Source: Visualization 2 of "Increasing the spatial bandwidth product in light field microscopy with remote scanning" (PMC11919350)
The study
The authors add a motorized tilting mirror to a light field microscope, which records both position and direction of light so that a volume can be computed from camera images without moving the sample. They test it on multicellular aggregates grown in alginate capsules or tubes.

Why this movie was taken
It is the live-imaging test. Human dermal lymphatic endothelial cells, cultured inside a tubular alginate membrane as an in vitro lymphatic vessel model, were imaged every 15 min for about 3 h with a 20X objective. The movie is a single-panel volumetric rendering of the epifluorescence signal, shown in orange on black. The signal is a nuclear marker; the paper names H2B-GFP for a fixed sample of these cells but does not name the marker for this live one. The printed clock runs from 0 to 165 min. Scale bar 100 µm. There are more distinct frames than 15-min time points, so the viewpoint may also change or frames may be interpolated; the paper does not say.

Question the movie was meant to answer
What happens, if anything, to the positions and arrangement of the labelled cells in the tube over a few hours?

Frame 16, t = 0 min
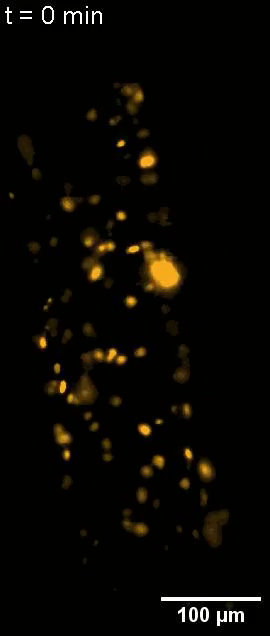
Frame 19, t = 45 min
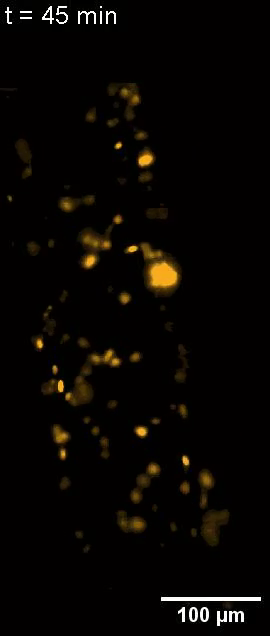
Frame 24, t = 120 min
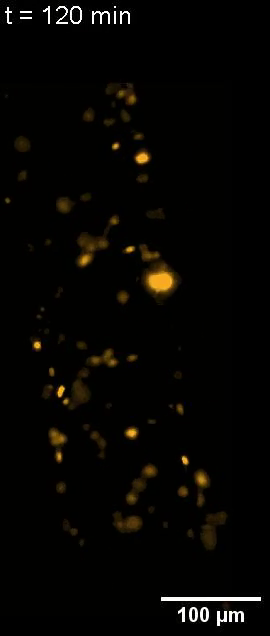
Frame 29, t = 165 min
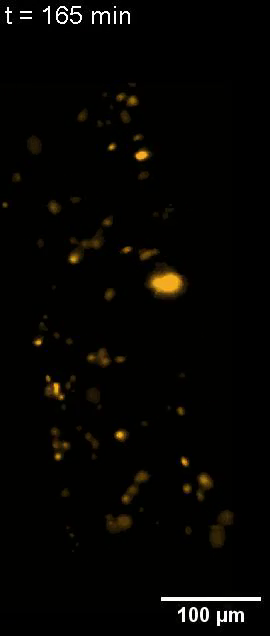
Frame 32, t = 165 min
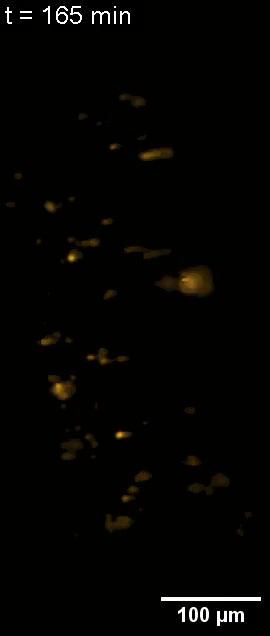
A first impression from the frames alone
Nuclei on both sides converge on one mid-tube group, early and then stop. Seen: at 0 min the outer two nuclei are about 57 µm apart along the tube. The bright one moves roughly 12 µm toward the narrow end while the other moves a few µm toward the wide end. By 45 min their axial gap is about 41 µm and by 165 min about 36 µm, with most of the closure between 15 and 45 min. The axial gap is nearly the same in all turning views at 0 min and in all turning views at 165 min, so changing viewpoint does not explain it. Known: endothelial cells pull on neighbours through junctions and on shared matrix. Inference: this could be a local contraction centre, an early step in cord or cluster assembly. The notes treated these as separate moves and did not report the two-sided convergence.

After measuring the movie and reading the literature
Lymphatic cell nuclei draw together, mostly early on
In one gel tube of living lymphatic vessel cells, one pair of nuclei on either side of a small group moved about 20 µm closer along the tube in under three hours, mostly in the first 45 minutes, but nothing shows that the group is pulling them and a similar gathering occurs at one other place in the tube.

The cause cannot be tested here: there is no bead, matrix, junction or myosin readout, and the one partial test, for an inward field round the group, came out against a contraction centre. What follows concerns one pair of nuclei in one tube.

Human dermal lymphatic endothelial cells in an alginate tube were followed for 165 min. The first reader saw two nuclei close in on a small group from opposite sides and then stop.

The approach is real. The axial gap falls from 57 to 37 µm, three quarters of it by 45 min, and it is the same in all 16 views at 0 min and all 15 at 165 min. The bright nucleus moves 14 µm and the isolated one 6.6 µm. A dim blob near the bright nucleus's final place raised the worry of a swap; the blob lies at another depth, while the bright nucleus changes its parallax exactly as its neighbours do.

How special is it? By 45 min the pair is first of 121 comparable pairs, and the largest local closure exceeds shuffled displacements (p = 0.036). Over the whole movie it is fourth of 121 and p = 0.10, and the windows were chosen after the fact. In-plane distance falls only 14 µm, and the bright nucleus partly moves off again from the near group nucleus. Movement across the whole field is greatest in the first 30 min, so early timing is partly general. Two-sided closure appears at 4 of 41 overlapping centres against one by shuffling (p = 0.011), in two places: this group and one lower in the tube, where another pair closes 27 µm as nuclei gather into a chain.

Is the group pulling? Of 20 nuclei within 110 µm only 9 move inward. The pill-shaped nucleus barely moves, and the large bright body moves 10 µm away, although it sits at a different depth and is beside the group only in projection. In favour, one nucleus further out moves 6 µm inward and a dim strand spans the narrow side. Traction, directed migration and chance cannot be separated.

The source paper marks this bright nucleus with the blue arrow in Fig. 5c and says that cells reorganise; it does not describe or measure the two-sided approach, and the supplement holds no time-lapse. Endothelial cells moving toward each other and clustering within hours is known in other cultures; lymphatic cells in alginate tubes are described at day scale in the passages read. The verdict: real, probably ordinary rearrangement, a new setting for a known behaviour. Tracking the 3D volumes in more tubes with beads would decide it.

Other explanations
1) Independent migration, mainly one nucleus moving 14 µm, picked post hoc. About 22%. For: unequal shares; p = 0.10 over the whole movie; 4th of 121. Against: 1st of 121 and p = 0.036 by 45 min; two-sided closure commoner than chance (p = 0.011).
2) Contraction centred on this group. About 10%. For: the nucleus further on the wide side (y 301) also moves -6 µm, and a dim strand lies between the isolated nucleus and g3 from 0 min on, though it may be bleed between nuclei. Against: only 9 of 20 nuclei within 110 µm move inward; the pill nucleus barely moves; the brightest body goes +10 µm AWAY (y 272.6 to 282.5), though it is at another depth (parallax near -5 against +0.5 to +1.4 px/frame), so it counts only weakly and 'beside' is a projection effect.
3) Viewpoint, drift, depth drift, stitching or rendering. About 2%. Field-wide leftward drift (median -8 µm) and a parallax rise (+0.72, MAD 0.35) show sample or focus drift, but neither changes an axial gap by 20 µm. The supplement says stitching coordinates are calculated once and can be reused. Fading (mean 6.0 to 3.1) dims nuclei without moving peaks.
4) Nucleus swap between 15 and 45 min. About 1%: rejected by the intermediate position at 30 min and matched parallax.

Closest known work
Nearest: PMC10797481 (opened, passages): endothelial cells on soft deformable fibres extend and migrate toward each other and form clusters, with faster migration in the first two hours; same approach and similar timing, but just seeded on synthetic fibres, with matrix displacement measured. What is left as new here is only the setting: lymphatic cells in an alginate tube, 1 tube. PMC6327038 (opened, passages): HUVEC traction moves matrix and assembles networks, most connections in the first four hours, blocked by blebbistatin and Y-27632. PMC13331603 (opened, passages): human dermal lymphatic endothelial cells in alginate-shelled tubes go from dispersed at day 1 to a wall-lining monolayer by day 7; nearest sample, no hour-scale convergence in the passages read. PMC6398478 (abstract only): contractile stress detaches epithelial monolayers in alginate tubes. PMC11919350: source paper, opened.

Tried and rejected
View-angle artefact (gap constant to 0.4 µm over the views). Nucleus swap (parallax match). Whole-tube axial compression (median dy +1.7 µm, median pair change -1.5 µm). Parallax as the cause of leftward drift (correlation with dx only -0.34). Radial inflow centred on the group (9 of 20 inward). The first tracker pass on the turning views failed on the dim blob, replaced by per-frame peaks. The first pair test left out the bright nucleus because of a tight linking limit; repeated with it.

